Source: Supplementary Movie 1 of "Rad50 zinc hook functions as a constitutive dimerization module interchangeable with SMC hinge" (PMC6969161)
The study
The authors use high-speed atomic force microscopy (AFM) to film purified Mre11/Rad50 complexes from human, yeast and bacteria in solution. The complex has two Mre11 and two Rad50 molecules. The Rad50 ATPase "heads", with Mre11 bound, form a large globular domain. Each Rad50 also has a coiled-coil "arm" about 50 nm long, with a zinc-binding "hook" at its far end. Both head and hook are possible dimerization sites.

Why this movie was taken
It is part of the basic description of the human Mre11/Rad50/Nbs1 (MRN) complex, made in insect (Sf9) cells and purified; only a portion of the complexes contained Nbs1. No cells and no fluorescent markers are present. Protein was placed on bare mica and scanned in buffer with ATP-γ-S, a slowly hydrolysed ATP analogue. Colour shows height: brighter is taller, dark is the mica. Single panel, 130 ms per frame, about 30 s in all, with a printed clock. Scale bar 25 nm.

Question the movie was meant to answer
What shape does a human MRN complex take in solution, and how do its parts move and connect over time?

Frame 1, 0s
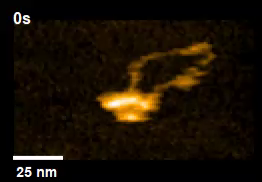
This is a single human Mre11/Rad50 complex, apparently closed into a ring: the heads join at one end and the two Rad50 arms meet at the other. In cells, MRN binds broken DNA ends, where Mre11 supplies the nuclease, the Rad50 ATPase switches the heads between conformations, and the coiled coils help tether DNA. ATP normally favours engaged Rad50 heads, and ATP-γ-S should prolong that state, although the Mre11 dimer can also hold the heads together.

The heads with Mre11 form the tallest mass, about 30 nm wide with tip broadening and split into several lobes. Those lobes could be individual head or Mre11 domains, but they cannot be assigned, nor can Nbs1 be recognised. Two thin arms leave the mass at separate points and enclose bare mica, so the coiled coils are apart along most of their length. One arm traces roughly 50 nm and bends sharply near the head, which suggests a flexible site. The arms converge at the far end, probably through the zinc hooks, though the contact is thin and uneven there, and a chance crossing is not excluded.

The movie will test which connection lasts, heads or hooks, and how freely the arms bend, on mica that may itself restrain them.

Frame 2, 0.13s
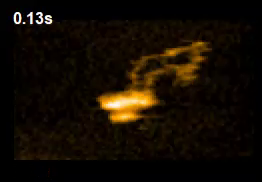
The Rad50 arms are bending independently of the head within a single frame, while the complex keeps its ring. The arm that previously slanted straight out from the edge of the heads now rises beside its partner and then kinks, so its head-proximal half has swung inward by about 8 nm. The two coiled coils run roughly parallel there, narrowing the ring. Such a jump in 130 ms fits thermal motion of a flexible coiled coil loosely held on mica, and needs no nucleotide hydrolysis. Both arms now bend near the heads, so that flexible site is probably shared.

The far ends stay close, with patchy signal still linking them, which favours a hook-mediated contact over a chance crossing without proving it. The distal part of the moved arm is broad and streaked, probably because it shifted while being scanned. Faint signal between the arms is too weak to call zipping. The heads stay joined; their slight change in lobe outline could be scan noise.

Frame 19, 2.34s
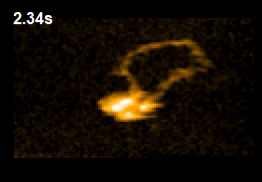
The two Rad50 coiled coils swing apart and together repeatedly while the complex stays closed at both ends. The ring widens, narrows around 1.3 s, reopens, narrows again near 1.95 s and is now open, with the arms roughly 15-20 nm apart at mid-length. The narrowing noted at 0.13 s was therefore a passing fluctuation, not a step toward stable zipping. Reversals within about 0.4 s, without a consistent direction, fit thermal bending better than slow ATP-γ-S hydrolysis, although the scanning tip may contribute.

The distal ends shift by about 10 nm yet stay together, now meeting at a pointed apex. Ends that move as a pair strengthen the case for zinc-hook dimerization over a chance crossing, though brief openings between scans could be missed. One arm again kinks sharply about a third of the way from the heads, supporting a flexible site there. The heads remain joined; their lobes are now better separated, but this varies from scan to scan and does not establish head disengagement.

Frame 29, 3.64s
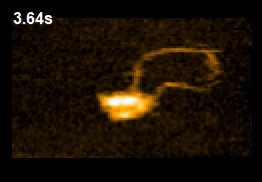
The complex remains a closed ring while its coiled coils keep bending, with motion concentrated in the half away from the heads. The head-proximal kink seen in one arm at 2.34 s relaxes by 2.73 s into a smooth upright curve, so the flexible site there does not lock the arm into a bend. The other arm alternates between slanting and lying flatter, and now bends near the heads and bows outward, widening the ring.

The far stretch turns patchy and streaked, most clearly near 2.6 and 3.38 s, with a small apparent gap at 2.73 s, then is nearly continuous again. Motion during scanning explains this better than repeated hook separation, since the ring always recovers.

The traced contour is about 100 nm, matching two 50 nm arms. If they are equal, the hooks probably lie nearer the sharp far corner, so the pointed apex and patchy contact I described earlier may be mobile coiled coil. The heads stay joined; their lobe changes are only scan-to-scan variation.

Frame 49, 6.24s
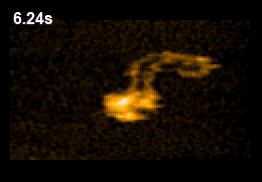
The Rad50 coiled coils stay bowed apart until about 5.85 s, then fold together within 0.4 s. The more mobile arm, which had slanted outward, now rises from the heads alongside its partner. It has swung inward by more than 10 nm and meets that partner beyond mid-length, leaving a small loop at the far end. Motion is therefore not confined to the distal half, as my last note implied; the hinge near the heads drives this change. The arms touch or nearly touch, but earlier narrowings reversed, so stable zipping is unproven. The speed fits thermal collapse rather than ATP-γ-S turnover.

Just before the collapse the ring looks broken in several scans: in the mobile arm at 5.46 and 5.85 s, and most clearly at the far end at 5.72 s, where both arms stop short of each other. Brief hook opening is possible, but the ring is closed at 5.59 s and again at 5.98 s, so fast motion during the scan is likelier. A taller spot recurs about 50 nm along the steadier arm, probably marking the joined hooks. The heads remain joined, although the lobe beneath the moving arm looks more distinct, perhaps from local flexing.

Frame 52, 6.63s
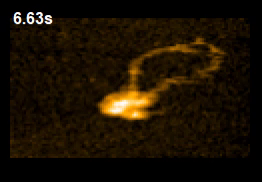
The two Rad50 coiled coils separate again almost at once, so the pairing at 6.24 s was a brief encounter and not stable zipping. The arms are already apart at mid-length by 6.37 s, while both still rise side by side from the heads. The mobile arm's head-proximal bend relaxes later, and by 6.63 s that arm slants outward, leaving the ring roughly 15-20 nm wide. Opening thus seems to start away from the heads, with the flexible site near them following. Thermal motion explains this reversal within about 0.4 s, without nucleotide turnover, although the tip could have helped.

The steadier arm loses signal mid-coil at 6.37 s, and the mobile arm does so near the far end at 6.5 s. A coiled coil is unlikely to break and re-form, so such gaps probably reflect motion during scanning, which weakens the case for hook opening at 5.85 s. The ring is nearly continuous again, with a small projection about 50 nm along the steadier arm that may mark the joined hooks. The heads stay together.

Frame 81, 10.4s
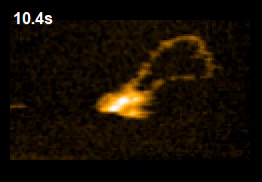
The complex stays closed while both Rad50 arms keep pivoting near the heads. The arm I called steadier changes most: it stood upright at first, leaves the heads obliquely from about 7.5 s, is upright again near 9.5 s and is oblique once more by 10.01 s, so that label no longer fits. This back-and-forth strengthens the case for a flexible site at the base of each coiled coil.

Near 8.58 s the ring stretches into a narrow point about 50 nm from the heads, with arms of similar length. That is where joined zinc hooks should lie, so hook dimerization gains support. At 8.71 and 9.1 s the coiled coils nearly touch close to the heads, part by 9.49 s, nearly touch again at 10.27 s and have eased apart one scan later. These encounters recur in the same region without leading to stable zipping. At 10.4 s the ring is pear-shaped, narrow near the heads and about 20 nm wide farther out.

Gaps move between arms and the far end streaks at 9.75 s, probably from motion during scanning, though brief hook opening cannot be excluded. The heads remain one mass; their merging and reappearing lobes show no lasting disengagement.

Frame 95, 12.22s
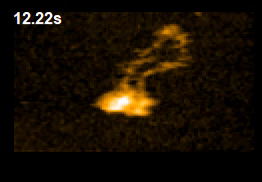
The Rad50 coiled coils collapse together and reopen, and the ring stays closed at the heads and, apparently, at the hooks. At 11.05 s the ring is stretched, reaching nearly 50 nm from the heads. By 11.31 s the arms lie close along much of their length, yet they have parted again one scan later, at 11.44 s, and narrow unevenly afterwards, at 11.83 s approaching each other about 10 nm from the heads. Reversal this quick again suggests thermal motion rather than zipping or nucleotide turnover.

A longer-lasting change starts at 11.18 s. Both arms, oblique at 11.05 s, now rise steeply from the heads and keep doing so, and the whole ring turns about 10° more upright. At 12.22 s each arm bends about 8-10 nm out, then runs beside its partner before a wider distal loop. I had placed the flexible site at the base, but part of the bending is farther along each coil. Because both arms reorient together, a slight head rotation or shared re-adhesion to mica may contribute.

The gaps move and refill, probably from motion during scanning. The heads remain one mass, and their rounder outline shows no clear disengagement. The taller far-end spot could be the hooks or raised coil.

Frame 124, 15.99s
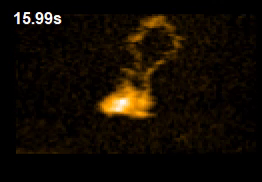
The complex remains a ring, now held more upright, and its Rad50 coiled coils pinch together repeatedly about 10 nm from the heads while the rest of the loop stays open. At 12.48 s the pinch turns the ring into a figure of eight, but by 12.87 s the arms are apart there and one of them rises, then bends sharply outward. By 13.52 s that arm has swung back more than 10 nm toward its partner. The arms touch or nearly touch at 13.52 s, look crossed at 13.65 s, pinch again at 14.04 s, open by 14.69 s and close once more at 15.21-15.6 s. Recurrence at one place suggests a preferred bend, a weak contact or a crossing there, perhaps set by how the arms leave the heads, but each reopening argues against stable zipping.

Beyond it, the loop rounds out to over 20 nm wide by 15.99 s, so the distal coils bend freely. The far end nears the scan edge at times from 13.52 to 15.34 s, so hook contact cannot be judged fully then, but it is continuous again now. Mid-coil gaps still refill, as expected from scanning motion. The heads show no lasting separation.

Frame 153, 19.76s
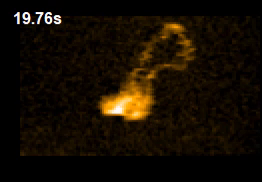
The Rad50 coiled coils open from a pinched figure of eight, fold into a narrow upright form, and open again, while the ring pivots on the heads. At 16.25 and 16.38 s the arms meet part-way out; at 16.51 s they are apart from base to tip. From 16.77 to 17.42 s the loop then stays narrow, with places where the arms cross or touch and small openings between them. That is longer than the earlier collapses, but the crossing points shift from scan to scan, so this looks like two arms loosely wrapped or overlapping and not a zipped rod. By 17.68-17.94 s the ring leans over as a long, slim loop with the arms diverging from the heads, and by 19.11 s it is round again, over 20 nm wide. Because both arms swing together, their joined far ends probably couple them; flexible bases would allow this without nucleotide turnover.

The near-head pinch is absent at 16.51 and 17.94 s and returns about 10-15 nm out by 19.11 s. That favours a recurring bend or weak contact over a fixed one. One arm now kinks sharply just beyond it.

The far end is cut off by the scan edge during the narrow phase, so the hooks cannot be judged then, but its unbroken arc at 19.11 s supports lasting hook dimerization. The heads stay joined; the new blur between the arm bases is probably moving coil, though a shifted head domain is possible.

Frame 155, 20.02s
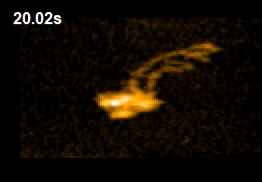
The complex collapses from a round loop into a long, slim one within about 0.13 s, because both Rad50 coiled coils lean over and straighten together. By 19.89 s the distal arc has drawn out into a point, and by 20.02 s the arms run as roughly parallel, gently curved strands several nanometres apart, reaching about 50 nm from the heads. That is close to full arm length, so the outer tip is probably near the hooks. Coupled leaning at this speed fits thermal motion of flexible coils, perhaps helped by the tip.

The pinch near the heads, still narrow at 19.89 s, has eased by 20.02 s, so the closeness there is reversible, whether or not the coils actually touch. The arm bases are now distinct, so the earlier blur there was probably moving coil.

The distal end now looks forked, and one arm fades before the tip. Brief hook opening is possible, but the streaks suggest motion during scanning. The heads appear flatter and wider, perhaps from rocking, yet stay joined.

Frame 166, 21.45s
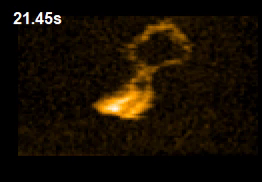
The complex holds its slim, leaning form for about a second, then swings back upright and reopens into a round loop. Both Rad50 coiled coils stay stretched side by side until 21.06 s, look patchy as they move at 21.19 s, and by 21.45 s enclose a distal loop roughly 20-30 nm across. The arms again travel together, as expected if their far ends are coupled, and thermal bending explains this without nucleotide turnover.

The forked tip at 20.02 s is a clean, closed point by 20.54 s, which makes hook opening there less likely. It looks frayed again from 20.67 to 20.93 s and is a closed loop by 21.06 s. Fraying over three scans could hide a brief release, but fast tip motion would look the same, and the ends do not drift apart afterwards.

The arms come together again about 10 nm from the heads by 20.28 s, run side by side without a clear pinch at 20.93 s, are apart at 21.19 s, and are pinched at 21.45 s. This happens in both slim and round loops, so it does not depend on distal shape. Whether the coils touch there or cross is unresolved. The heads change outline but remain joined.

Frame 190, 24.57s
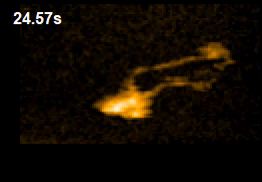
The complex alternates between a pinched round loop and slimmer forms until 23.53 s, collapses for two scans, then opens at its base and leans over. The near-head pinch releases at 21.97 s, is back at 22.1 and 23.01 s and still holds a round loop at 23.53 s. At 23.66 and 23.79 s the two Rad50 arms lie close or crossed along their whole visible length, yet they part by 23.92 s, so full-length closeness is also short-lived here. Between 23.92 and 24.05 s the pinch goes and the ring, now wide, tips over by nearly 30° with the arms diverging straight from the heads. By 24.57 s they form a long, slim loop, again consistent with thermal bending.

A loose particle appears at the scan edge from 23.66 s and lies roughly 10 nm beyond the ring at 24.05 s. It streaks past at 24.18 and 24.31 s and is not seen at 24.44 s, when the ring's distal outline is still traceable. At 24.57 s a broad mass sits near the end of one arm, about 50 nm out, where its hook should lie. The particle may have attached there, but comparably broad distal masses appeared earlier, as at 1.17 s, with no particle in view, so folded or raised coil explains it as well. The other arm fades about 5 nm short of the remaining distal signal; streaking means one frame cannot show hook opening. The heads remain joined.

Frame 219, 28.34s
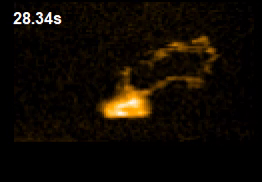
The complex keeps its ring while loose protein moves around it and meets it again, so the hook opening I considered at 24.57 s now looks less likely. The broad distal mass is gone by 24.83 s. A particle stays about 15-20 nm beyond the Rad50 coils from 24.96 to 25.74 s, jumps nearly 30 nm alongside the ring by 25.87 s, and is joined by a second bright object at 26.0 s. At 26.13 s its streaks run toward the distal part of one arm, and at 26.26 s no separate particle is visible while that arm carries a broad bump. A particle lies clear of the ring again at 26.39 s and none is seen at 26.52 s. This is probably a brief contact with the coil, within one or two scans, though its identity is unknown and chance overlap on the mica is possible.

The encounter does not open the ring: the far end is continuous at 25.22, 26.52 and 27.69 s, and the jagged edges at 25.87 and 28.34 s fit motion during scanning.

The pinch about 10 nm from the heads stays absent in these views, so the arms can remain apart there for seconds. One arm wavers most: its head-proximal part blurs inward at 26.52 s, and at 28.34 s a gap of about 10 nm separates its base from the displaced distal coil, probably fast bending rather than breakage. The heads change outline between scans but stay joined.

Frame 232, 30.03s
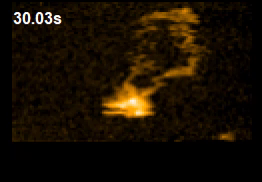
The complex stays a leaning loop for more than a second, then swings upright in the last scan, between 29.9 and 30.03 s, carrying both Rad50 arms and their far ends together. The wavering arm is continuous from base to tip by 28.47 s, so the gap at 28.34 s was indeed fast bending and not breakage. The same arm loses signal again at 29.38 and 29.64 s, when it dips close to its partner, and refills by 29.9 s. The loop slims by 29.12 s and widens again, as a thermally bending coil would. At 28.47 s a broad mass sits near the end of one arm with no loose particle nearby, which shows that folded or raised coil can produce such a mass.

At 30.03 s one arm kinks almost at a right angle, roughly 25 nm from the heads and so near its middle, which means sharp bending is not limited to the head-proximal sites. The other arm is smeared along most of its length. The heads are streaked too, so rocking or tip disturbance may have contributed to the swing.

The far end is faint and frayed at 29.51 and 29.77 s, but an unbroken arc joins the arms at 29.9 s, before the swing. Over 30 s the heads never visibly separate, and the recurring distal closure favours lasting hook dimerization, though openings shorter than a scan could be missed. The arms' flexibility between these two joints needs no nucleotide turnover.

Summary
MRN works here as a closed ring: Rad50 heads with Mre11 form one joint, and two flexible coiled coils probably meet at the zinc hooks. The heads stay joined throughout, while the arms bend, pivot and reorient. At 0 s the arms enclose bare mica. They fold together by 6.24 s but separate again by 6.63 s, a brief encounter without stable zipping. Near-head approaches are already seen around 1.3, 9.1 and 10.27 s. From about 12.5 to 23.5 s, when the ring mostly stands upright, the arms often pinch roughly 10 nm from the heads, and the loop beyond alternates between round and slim (collapse at 20.02 s, round again at 21.45 s). The longest narrow phase, 16.77-17.42 s, and a full-length collapse at 23.66-23.79 s both reverse. Loose particles pass near the ring between 23.66 and 26.39 s, and one probably touches the distal coil at about 26.2 s, with the ring still closed afterwards. In the last scan, at 30.03 s, the complex has swung upright, with one arm sharply kinked. Fast reversals, with several swings back and forth, fit thermal bending better than slow ATP-γ-S turnover, though mica and the scanning tip may influence them.

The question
The movie answers partly. This complex takes the shape of a ring, with joined heads and flexible arms, each about 50 nm along its contour, that meet at their far ends. Closure is clear at 6.76, 21.45 and 29.9 s; 0, 12.22 and 30.03 s show how widely the arms rearrange. The heads never visibly separate, but engaged Rad50 domains cannot be distinguished from heads held by the Mre11 dimer. Rings also appear in the study's movie of human Mre11/Rad50 without ATP, so closure need not reflect the nucleotide. Repeated distal closure favours lasting hook dimerization, and the study's hook-mutant movie supports this: there the two arms spread to opposite sides of the head mass, which never happens here. The hooks are still unresolved, and openings shorter than a scan could be missed. Nbs1 cannot be identified, and one molecule on mica cannot show how common this shape is.

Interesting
First, the arms pinch repeatedly about 10 nm from the heads (12.48, 13.52, 15.34, 21.45 s), mostly while the ring stands upright, then stay apart there for seconds once it leans over after 24 s. This could be a weak contact between coils, a crossing, or a preferred bend set by how the arms leave the heads. I am fairly sure it recurs, unsure of its cause. Mapping pinch positions across many molecules, then mutating that segment, would test it.

Second, the coils bend sharply near the heads and, at 30.03 s, about 25 nm out, near mid-arm. Breaks in the coiled coil could act as hinges. Confidence is moderate near the heads, low farther out, where only one streaked scan shows it so strongly. Curvature maps compared with predicted coil breaks, and stiffening mutations, would test this.

Third, the arms approach closely along their length (6.24, 11.31, 17.29, 23.79 s) yet part again within about a second. Stable zipping may need DNA. Cryo-EM of human MRN found coiled coils closed into a clamp on DNA, and more open ones with ATP-γ-S when no DNA was seen bound [PMC12446458], which fits the open ring here. Reversal is well supported; the role of DNA is not tested by this movie. Filming with DNA, without nucleotide and on other surfaces would test it.

